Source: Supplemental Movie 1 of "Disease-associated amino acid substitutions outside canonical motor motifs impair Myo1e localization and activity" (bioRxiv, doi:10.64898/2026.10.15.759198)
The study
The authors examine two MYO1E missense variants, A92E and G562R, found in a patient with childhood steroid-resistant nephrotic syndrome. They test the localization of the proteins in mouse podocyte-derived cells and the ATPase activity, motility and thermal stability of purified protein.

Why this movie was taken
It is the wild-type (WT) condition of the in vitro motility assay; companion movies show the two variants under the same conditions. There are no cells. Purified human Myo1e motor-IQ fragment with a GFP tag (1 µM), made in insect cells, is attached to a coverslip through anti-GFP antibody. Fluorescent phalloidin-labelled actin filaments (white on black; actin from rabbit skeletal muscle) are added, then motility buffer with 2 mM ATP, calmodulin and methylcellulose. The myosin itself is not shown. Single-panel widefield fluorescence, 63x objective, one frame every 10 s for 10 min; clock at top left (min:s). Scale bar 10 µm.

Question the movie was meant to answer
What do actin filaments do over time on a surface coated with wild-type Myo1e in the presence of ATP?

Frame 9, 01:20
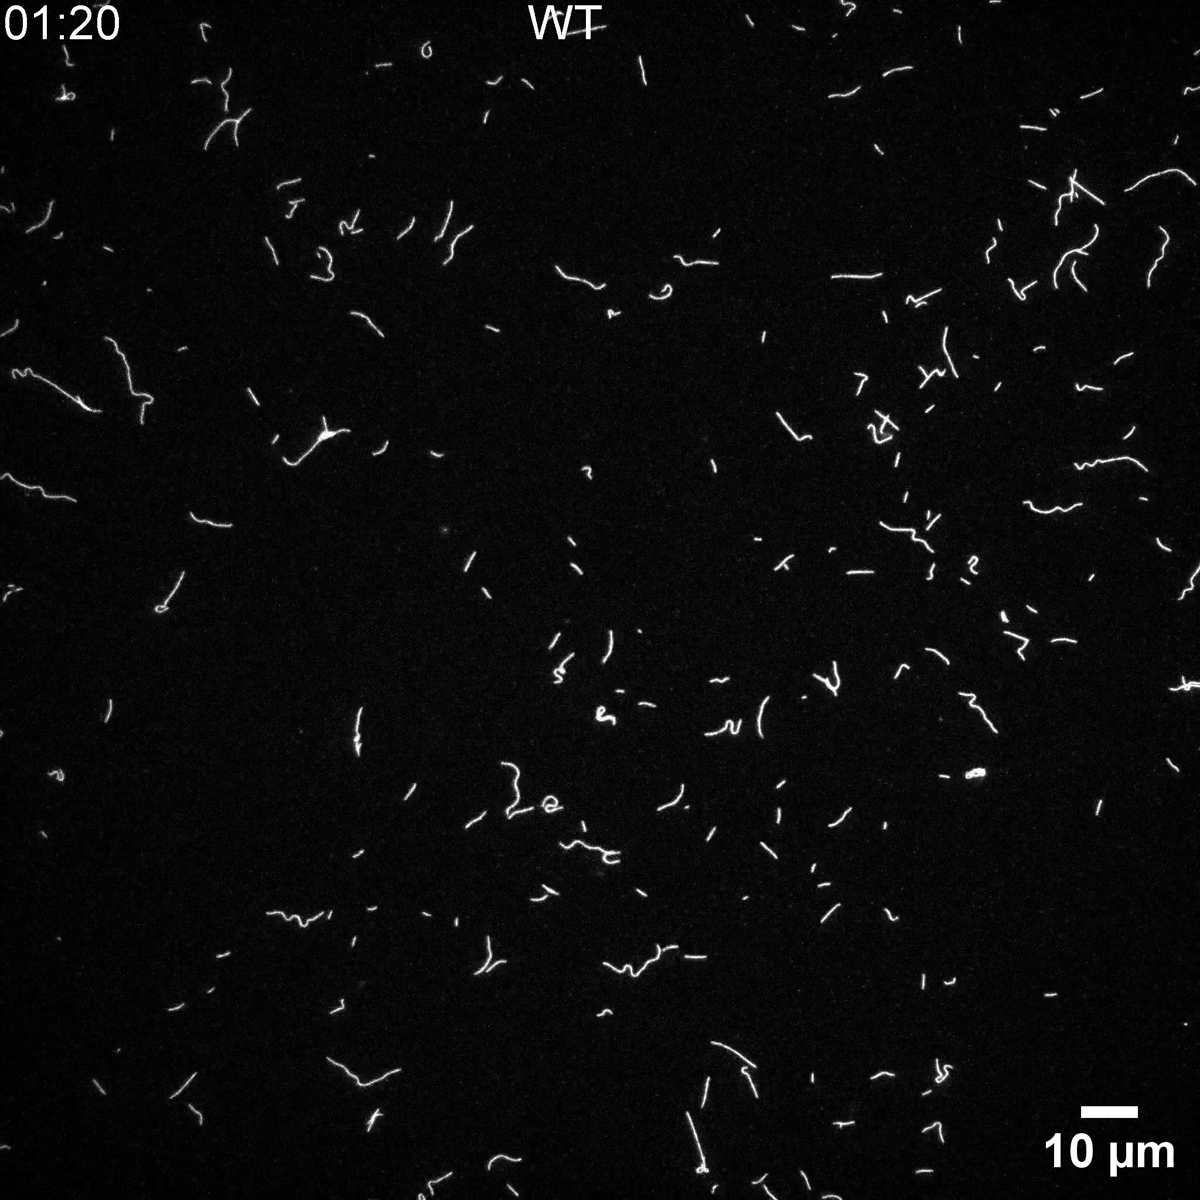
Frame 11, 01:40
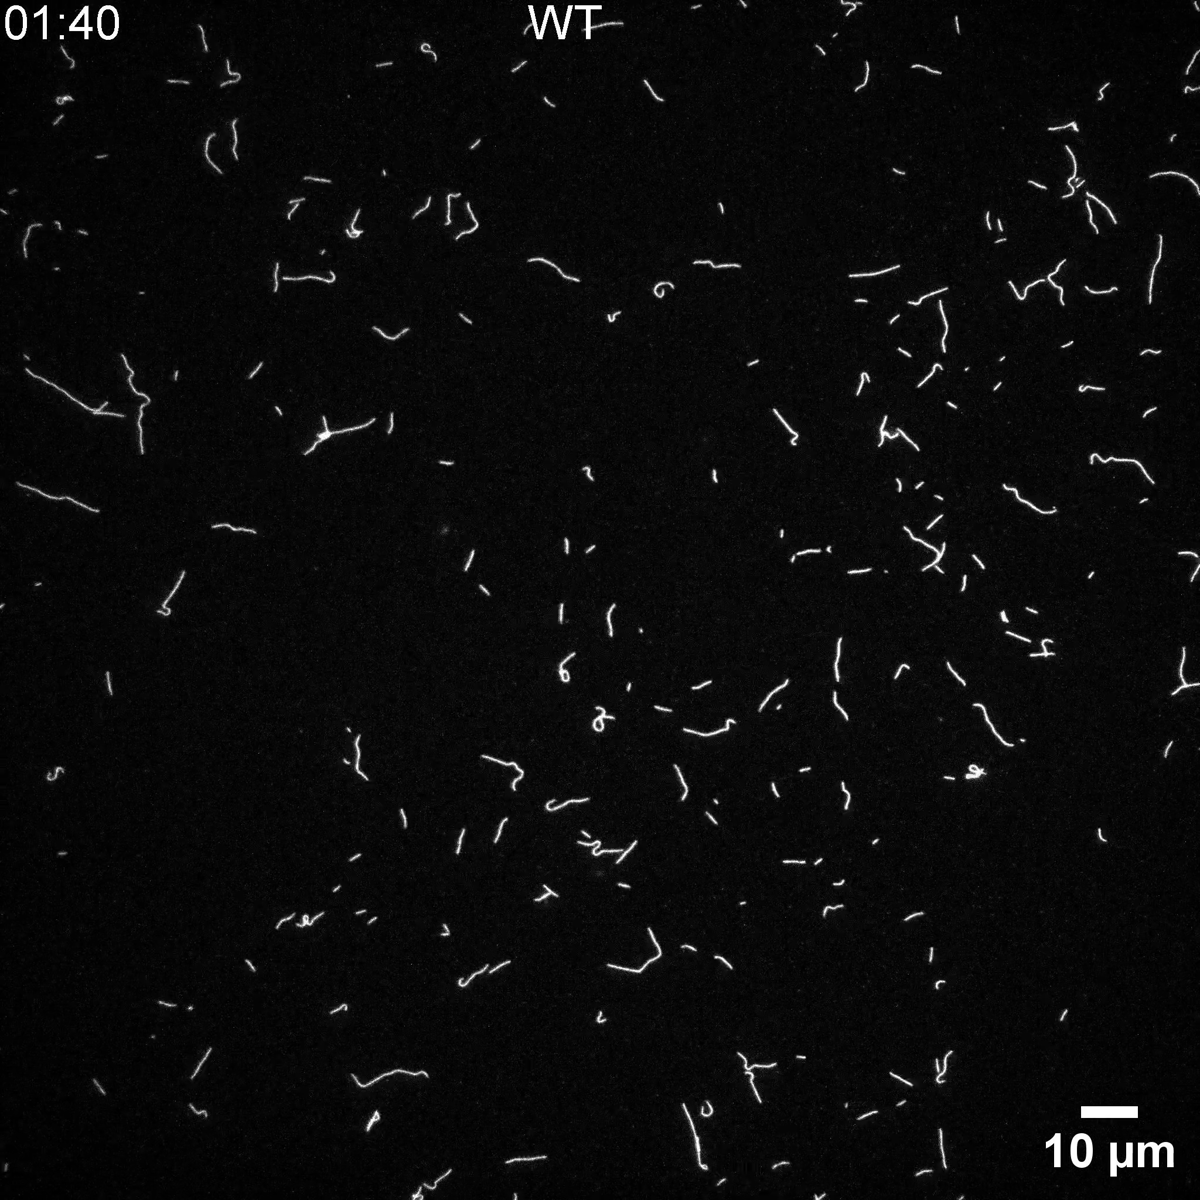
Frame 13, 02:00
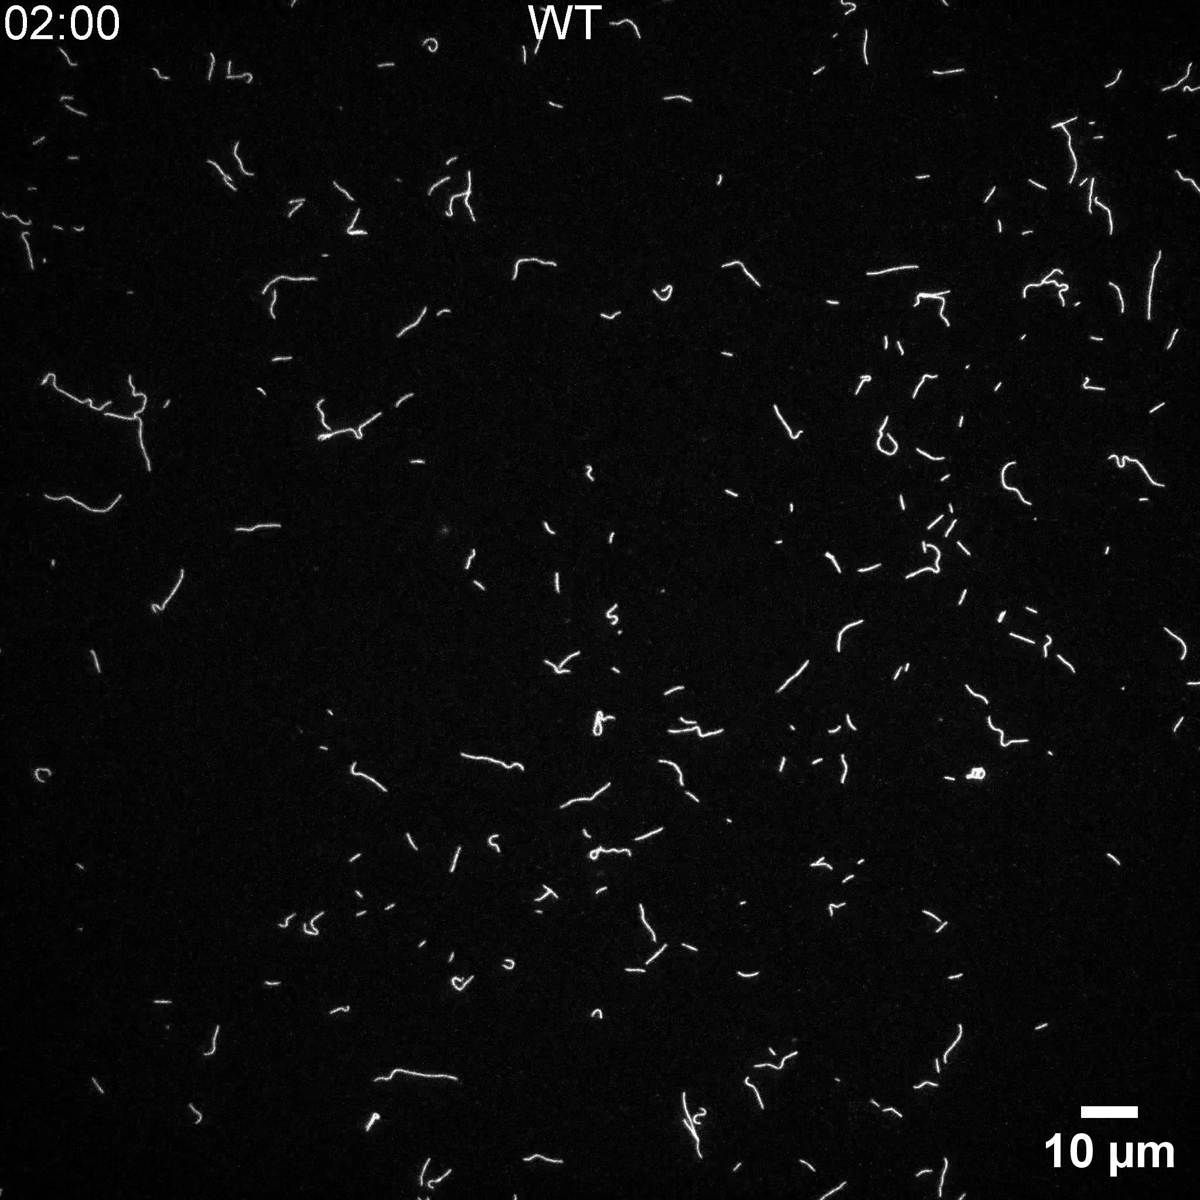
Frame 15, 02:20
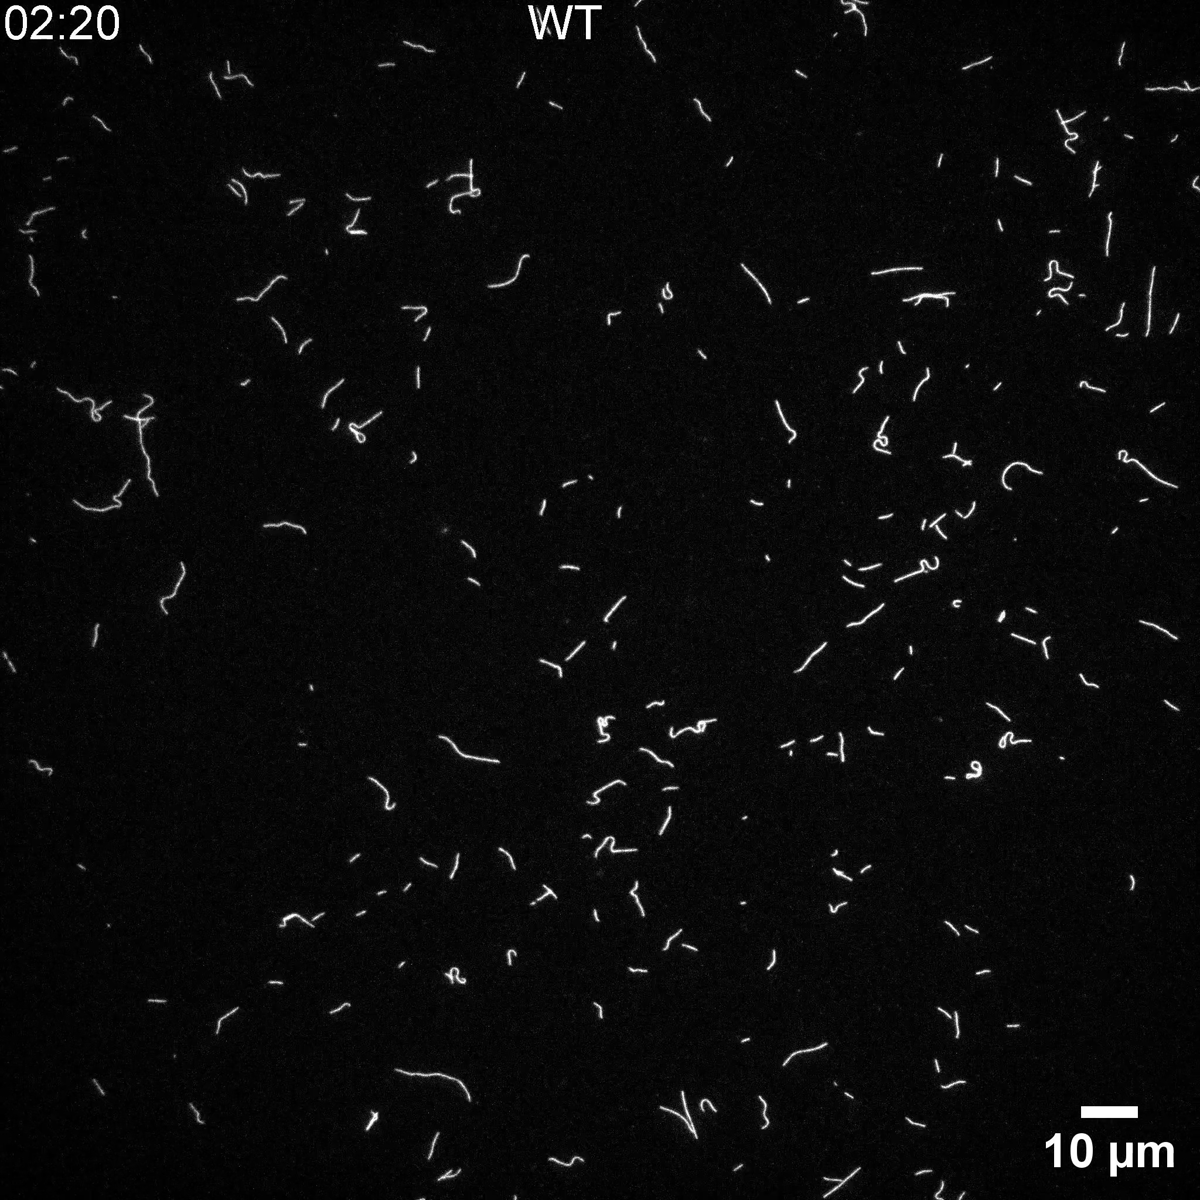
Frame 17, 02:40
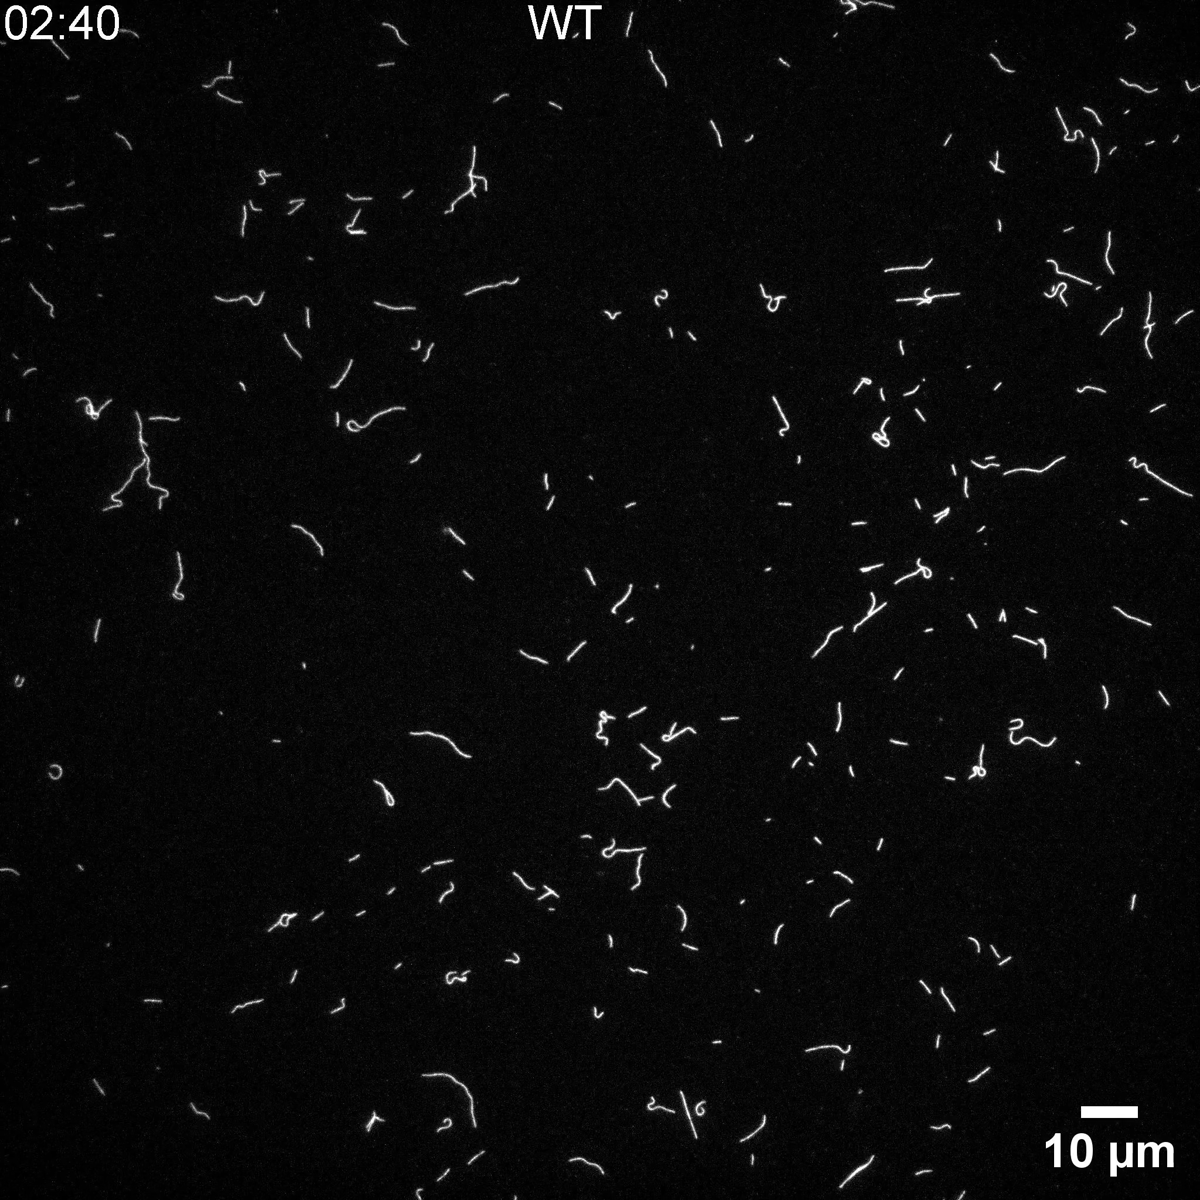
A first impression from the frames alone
A slow-creep state between free gliding and full arrest: straight filaments dragging a small hooked rear. The notes sort actin into gliding (about 0.23 µm/s) and held. Two filaments fit neither class. Each is straight with a small hook at its trailing end and advances along its own axis by roughly 6-9 µm in about 4 minutes, near 0.03 µm/s by rough reading of the contact sheets. They head in different directions (one up and left, one down) while close neighbours stay fixed, so drift cannot explain both. Creep without buckling or obvious release suggests a slipping contact at the rear, such as weakly bound or slow heads acting as viscous drag, with motors ahead keeping the shaft taut. In a 'stays put for a minute' measure, such filaments (about 2 µm/min) could be counted as held. Part of the rise in held actin may therefore be slow, loaded motion rather than arrest. Drag from inactive heads is known to slow gliding assays; a persistent hooked-rear creeping state in Myo1e is my reading.

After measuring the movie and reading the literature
Some restrained actin filaments creep before stopping
On wild-type myosin-1e two actin filaments that had been gliding normally dropped to about one-eighth speed and crept for minutes with a bent, moving tail, most likely because something partly holds them; such creeping is rare and is not a separate class of motion.

On active myosin a filament should glide or be stuck. The first reader saw two that did neither, and both are real (2 of 2). Each was gliding normally, at roughly 160-230 nm/s, then fell to creep within a few frames. F1 advanced at 31 nm/s over 270 s with no step above 0.74 µm. F2 crept at 32.5 nm/s in another direction. Held objects drifted by 0.14 µm or less per 110 s. The tracked gliding population, 150-250 nm/s, agrees with the paper's 242 nm/s.

What cannot be tested here comes first: the myosin is invisible, inactive heads were not varied, and frames are 10 s apart. The cause is inferred.

The reader proposed that the hooked rear is the drag. One severing event speaks mostly, not wholly, against this. When F2's rear came off, the freed piece glided away at ~140-250 nm/s. The shaft jumped 1.24 µm in that step, so some restraint was released, but it then settled at 9.8 nm/s instead of resuming gliding. F1 later stood still for 70 s while its hook kept moving. I favour contacts near the base of the hook, with motors pulling the shaft taut and pushing the tail into a moving buckle, at about 55%. A single fixed contact fails: F1 travelled ~13.7 µm, more than its length, and another filament crossed it at near-normal speed. Contacts must rebind, or be carried by the filament, for example as unlabelled blocking actin, which this assay contains.

Creep is not a separate class. It fills 25 of 865 windows on at most 14 of 253 filaments, without its own speed peak. Rear hooks mark creepers against gliders (4/14 v. 2/141) but not against held filaments (12/73). Creep does not explain the growth of held actin, which rises from 1/47 to 45/78 of longer filaments while steady creepers stay at 1-6. Speed during creep is uneven, and outcomes differ between tracks.

No hooked creeper appears in A92E (0 of 10 slow filaments) or G562R, though neither is a fair control.

The paper does not describe creep, and its plotted WT speeds exclude it. Dead heads impeding actin, beating of pinned filaments and breaking of pinned ones are known. What remains is a new case of a known kind, from two clear filaments in one movie.

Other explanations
1. The hook or its contact is the drag (first reader). For: the 1.24 µm jump at the break. Against: the shaft slowed to 9.8 nm/s afterwards, and the freed hook glided at once (n = 1). ~20%.
2. A load carried by the filament (unlabelled blocking actin, a GFP-antibody link, an antiparallel partner). For: travel beyond one filament length; fast crosser. Against: no brighter hook, so no labelled partner; unlabelled actin would be invisible. ~12%.
3. Too few active motors under the filament, with a thermally moving tail. For: a fluctuating tail looks similar. Against: fast crosser and fast freed piece. ~8%.
4. Stop-and-go faster than 10 s. For: F2 has uneven steps (0-1.24 µm). Against: F1 has none above 0.74 µm. ~5%.
5. Drift, identity swap or repeated frames: excluded.

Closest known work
Nearest: PMC6494787 (opened). Dead HMM heads are obstacles to sliding; blocking actin raises the motile fraction. Same: assay and likely cause. Differs: HMM; passages read give motile fraction and speed, no hooked creepers.
PMC12056559 (opened): simulated pinned filaments fluctuate, rotate or beat; cites inactive motors as pins. Differs: fixed pin, no creep.
PMC9719553 (opened): kinesin-driven microtubules break after their leading tip is pinned. Same: break at a restrained bend. Differs: microtubules, stationary tip.
PMC7948409 (opened): myosin forces buckle and sever gliding actin. Differs: no creeping subclass in passages read.
PMC5524339 (opened): a little slow mutant myosin gives intermittent motion. Differs: not steady creep.
PMC13738512 is the source paper. No Myo1e creep study found.
Left as new: minutes-long creep over more than one filament length with a mobile rear buckle on Myo1e, 2 clear filaments in one movie.

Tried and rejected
- A speed peak near 30 nm/s: not found.
- Creep explaining the rise in held actin: rejected. Filaments of at least 3 µm below 15 nm/s rise from 1/47 to 45/78; steady creepers stay at 1-6 per window.
- Creepers fully counted as held in a stay-put pixel test: only partly; 41-54% of a creeper's pixels are still bright 60 s later.
- Hook as a creep-specific sign: not supported; held filaments have it too.
- My own claim that creep decelerates steadily to arrest: withdrawn. F1 is non-monotonic; by eye only F1 was followed to full arrest. Automatic tracks 130, 345, 926 and 1377 also fall to about 15 nm/s or less, 345 after a faster spell, but 130 later moves again and 962 returns to ~200 nm/s.
- My own claim that the hook carried none of the restraint: withdrawn because of the jump at severing.
- Two scripts failed in part and were replaced.

